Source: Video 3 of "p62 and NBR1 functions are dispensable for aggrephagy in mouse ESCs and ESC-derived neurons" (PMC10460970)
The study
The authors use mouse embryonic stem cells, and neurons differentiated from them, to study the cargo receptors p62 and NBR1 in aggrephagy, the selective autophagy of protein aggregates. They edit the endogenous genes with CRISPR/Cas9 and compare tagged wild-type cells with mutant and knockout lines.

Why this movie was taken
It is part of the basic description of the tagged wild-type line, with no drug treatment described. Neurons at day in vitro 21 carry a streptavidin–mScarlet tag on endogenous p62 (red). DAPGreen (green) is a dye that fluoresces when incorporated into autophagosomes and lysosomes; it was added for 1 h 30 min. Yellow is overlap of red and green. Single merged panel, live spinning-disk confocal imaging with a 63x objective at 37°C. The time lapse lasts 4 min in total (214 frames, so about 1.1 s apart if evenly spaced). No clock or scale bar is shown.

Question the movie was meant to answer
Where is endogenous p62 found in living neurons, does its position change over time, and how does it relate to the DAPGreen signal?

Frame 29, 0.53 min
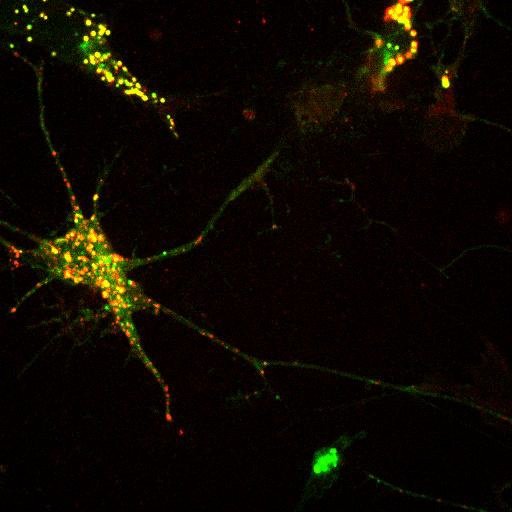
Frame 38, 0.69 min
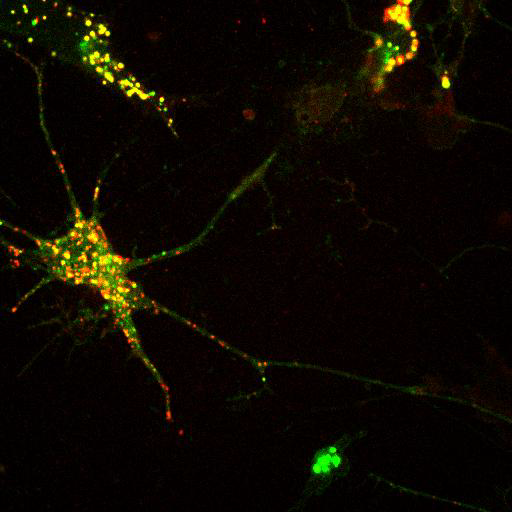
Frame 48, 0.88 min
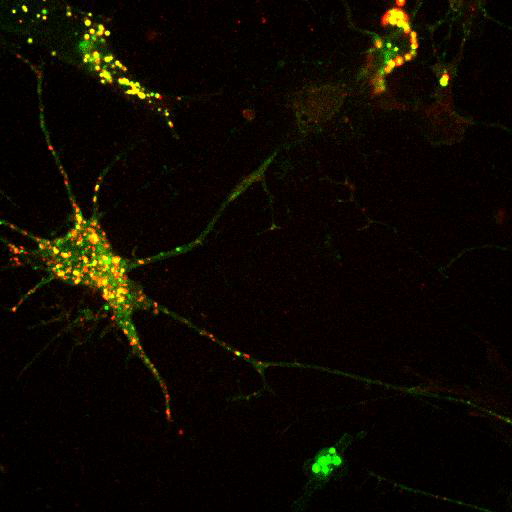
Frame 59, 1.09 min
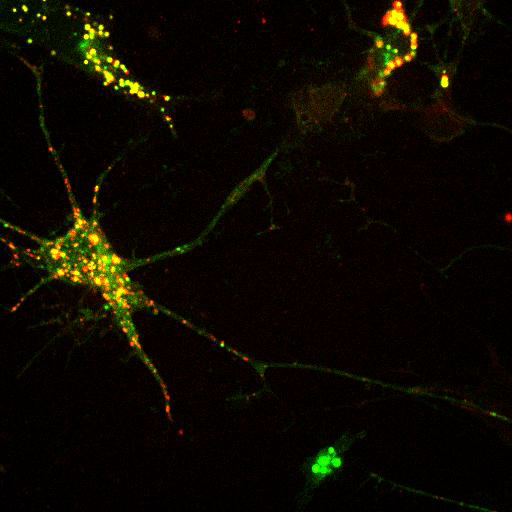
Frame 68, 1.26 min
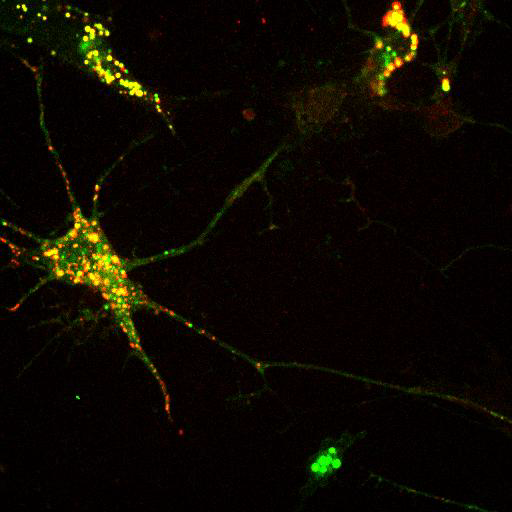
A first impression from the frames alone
P62-rich bodies repeatedly pass a nearly stationary DAPGreen organelle and each other's tracks without stable capture. Seen: p62-rich bodies run outward and back past the same DAPGreen-rich organelle several times (about 0.5-0.9, 1.5-2.1 and 2.9-3.8 min). The organelle shifts only slightly throughout, and neither partner visibly gains the other's label. Established: p62 binds LC3-family proteins, so contact with an LC3-bearing autophagosome could lead to attachment. Inference: the organelle may be a lysosome or closed autophagosome with no exposed LC3, or the mobile p62 may be on a vesicle or in a state unable to bind. A side-by-side pass within the optical limit need not be molecular contact.

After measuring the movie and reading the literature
P62 spots pass another organelle without sticking
In one process of one living neuron, moving spots carrying the waste-sorting protein p62 pass a slower, also p62-containing spot eight times without staying attached, which looks like ordinary organelle traffic, although brief touching cannot be excluded.

What is untested comes first. No microtubule, LC3 or lysosome marker was imaged with this traffic, there is no depth information, and I did not compare dwell times between wild type and the LIR mutant. The cause of non-capture therefore cannot be decided from these movies.

What is seen is real motion. In one process of one neuron, p62 bodies run out from the soma and back and pass one bright DAPGreen organelle eight times; none stays attached (8 of 8). Drift is at most 1.2 px, no frames repeat, and the colours register to the whole pixel.

Two parts of the first description fail. The organelle is not nearly stationary: it wanders about 9 um. And the partners are not one pure red and one pure green. The organelle already contains red signal well above shaft and above equally green spots in another cell. p62 bodies that slow down show green in four of five unconfounded episodes; one did not. The paper's own overlap figures vary, from about 30% to 80%, so some p62 bodies may indeed lack the dye.

Bodies pass with centres 0.5-1.0 um to the side of the organelle in seven of eight crossings. Since the paper's particles are about 1 um wide, that is side-by-side passage, not proof of separation. Seven of eight crossings last 1.2-3 s. One lasts 9 s: a body stalls where a dimmer p62 spot already sat, while the organelle moves past it.

Several measurements lean the other way. Mean crossing time is longer at the organelle than at virtual points, because of that stall. Green-to-red ratio rose slightly in three of seven crossings. Three large organelle moves fall at crossings, though not beyond chance (p=0.15). In V2 and V5 a slow organelle also moved as another passed. Occasional contact or pushing is possible.

The best account is ordinary transport of already formed autophagic or endolysosomal organelles, about 70%. That they use separate tracks, and carry p62 inside, is inference. Looser crossings without lasting capture appear by eye in three of four other movies, but the exact pair was not counted there.

The authors report movement of p62 structures, not crossings, in what I opened. The nearest opened paper estimates about 0.7% fusion per encounter in axons, so passing without capture is expected. What remains new is one kymograph-level example with endogenous p62. Low interest.

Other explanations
1. Real brief contact between organelles that seldom fuse (about 15%). For: separations are within the reported particle widths; published fusion about 0.7% per encounter in axons (PMC12005456); moves near crossings. Against: no lasting label change shown. Not tested: identities, z.
2. Steric or mechanical interaction: one slows, deflects or drags the other (about 8%). For: the 9 s stall; body lateral position at s60-78 about 1.9 px near versus 0.7 px far; coincident moves in V2 and V5. Against: mostly one episode, p=0.15, compression could shift red away from green, and a second p62 spot sat at the stall.
3. Failed LIR/LC3 binding of bare p62 condensates, the first reader's idea (about 5%). For: p62 binds LC3 (established); not excluded by images. Against: p62 already in the organelle and green on slow bodies. The LIR mutant movie was not compared quantitatively.
4. Artefact of drift, repeated frames or misregistration (about 2%): checks speak against it. Low green on fast bodies may reflect channel timing (inference, untested).

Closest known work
Nearest opened: PMC12005456, summary of Cason et al. 2022 (PMC9634976, tried, not available): about 270 possible endolysosome encounters per axonal autophagosome, about 2 fusions, about 0.7% per encounter. Same: passing without fusion is the rule. Differs: hippocampal axons and a model, no p62 or DAPGreen. Left as new: only a kymograph-level example with endogenous p62, from one organelle.
PMC6823667 (opened): crowding review; cargo may switch track to bypass obstacles and may stall at stationary cargo; cites Che et al. 2016 on cargo slowing at stationary organelles (PMC4695265, tried, not available). Same: crossing. Differs: no p62.
PMC11455771 (opened): RFP-LC3 puncta 71% static, 22% retrograde, 7% anterograde. Same: mixed motility. Differs: no crossings.
PMC9718525, PMC5132087: abstracts only, not opened.

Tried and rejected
Drift, repeated frames and whole-pixel channel shift: rejected; a first registration script failed. Coupling of organelle moves to crossings: not significant, low power. Dwell against virtual points: one outlier. Lateral deflection: suggestive, one episode dominates. Label transfer: mixed and weak. Other processes of this movie: paths missed some shafts, uninformative. Third excursion: a track jump at f159-160 suggests two bodies, so 'out and back' by one body is uncertain there. My earlier wording that passes are 'resolved' and on 'separate tracks' is withdrawn as too strong.

